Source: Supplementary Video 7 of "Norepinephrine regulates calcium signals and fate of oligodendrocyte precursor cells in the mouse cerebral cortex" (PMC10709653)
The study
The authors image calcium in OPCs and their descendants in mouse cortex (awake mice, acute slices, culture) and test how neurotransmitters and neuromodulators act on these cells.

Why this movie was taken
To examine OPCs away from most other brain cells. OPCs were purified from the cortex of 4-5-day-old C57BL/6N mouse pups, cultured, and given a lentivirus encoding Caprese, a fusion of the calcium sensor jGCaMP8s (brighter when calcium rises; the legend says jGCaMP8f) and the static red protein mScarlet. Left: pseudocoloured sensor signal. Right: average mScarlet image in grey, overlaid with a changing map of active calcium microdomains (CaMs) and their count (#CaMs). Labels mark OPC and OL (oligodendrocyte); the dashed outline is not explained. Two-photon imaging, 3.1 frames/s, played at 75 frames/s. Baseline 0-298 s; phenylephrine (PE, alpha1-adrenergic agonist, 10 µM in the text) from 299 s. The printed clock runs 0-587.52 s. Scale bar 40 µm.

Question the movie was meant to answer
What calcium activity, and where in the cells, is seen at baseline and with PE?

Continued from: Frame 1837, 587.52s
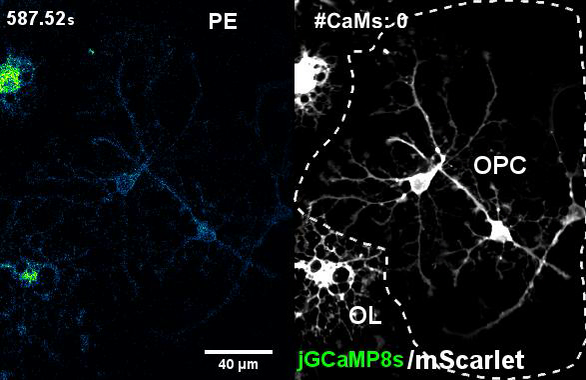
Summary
OPCs normally keep cytosolic calcium low, and alpha1-adrenergic receptors can raise it through Gq, IP3 and release from the endoplasmic reticulum. During baseline (0-298 s), the three precursors made rare, brief, weak local events: microdomains at about nine scattered sites, in about a quarter of sampled frames, never more than two at once. The most convincing repeating site lay near the third OPC's soma (160 and 193-205 s). About 20 s after PE began, the first OPC fired strongly in the middle of one process (318.72 s), again at 341.76 s, then spread both ways to the tip, branch point and sister branch by about 352 s, and intermittently to the trunk. The second OPC joined from 358.4 s, the third by about 380 s, and the count reached 16 at 380.16 s. Branches then cycled separately, with pauses and restarts. Events became small and isolated after about 496 s; after 531 s only two brief ones were counted. From about 570 s, a patch of the OL's outer network brightened on its own. Receptor desensitisation, falling IP3 or drained stores could explain the OPCs' decline.

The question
The movie answers this largely. At baseline, calcium events are few, local and confined to processes (zero at 0.00 s, one at 161.28 s, two at 193-195 s), with average sensor rises mostly below twofold. With PE, activity is stronger (up to about sixfold), repeated and widespread within OPC processes, thin and thick, from two microdomains at 322.56 s to seven at 400.64 s, with silent gaps (476.16 s) and none at the end (587.52 s). No soma was counted or rose measurably. The cause is less certain, because this is one field with no vehicle or antagonist test, and neighbouring lineage cells could contribute. The study's slice movie helps: with sodium channels blocked, PE also recruits OPC processes there, and the soma too. OLs lie outside the outline, so their lack of mapped microdomains is not evidence that they do not respond.

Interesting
First, calcium began in mid-branch in both labelled OPCs, about 38 µm from the first soma and 25 µm from the second, and spread from there at a few micrometres per second. The first cell's patch started each early round and was the last part of its arbor to fade. Such patches may hold dense IP3 receptors or receptors for noradrenaline. I am fairly confident of the starting places, less of true propagation; faster imaging and local IP3 uncaging would test it.

Second, neighbouring branches cycled separately: at 400.64 s the first OPC's outer arbor, trunk and hooked-process base were active while its other processes were quiet. Each branch may be a semi-independent calcium compartment, perhaps allowing local control of growth or contact. I am fairly confident of the independence, not of its function; in rat oligodendrocyte cultures, blocking spontaneous local transients impairs process branching [PMC7438061]. Measuring branch correlations alongside process motility, with and without store depletion, would help.

Third, activity ran down although PE presumably remained. It also declines in the slice movie, whereas a cultured OPC driven through an engineered Gq receptor in another of the study's movies stays active for more than 200 s. That hints at alpha1 receptor desensitisation over empty stores, but the cells and sensors differ, so I am unsure. PE washout and re-application, and a late challenge with another Gq agonist or a store-releasing drug, would separate them.

Fourth, the OL's late local rise, about 3.5-fold and still high at the end, has no earlier counterpart. One event more than 270 s after PE cannot be tied to the drug; longer recordings with OLs mapped would show whether they respond.

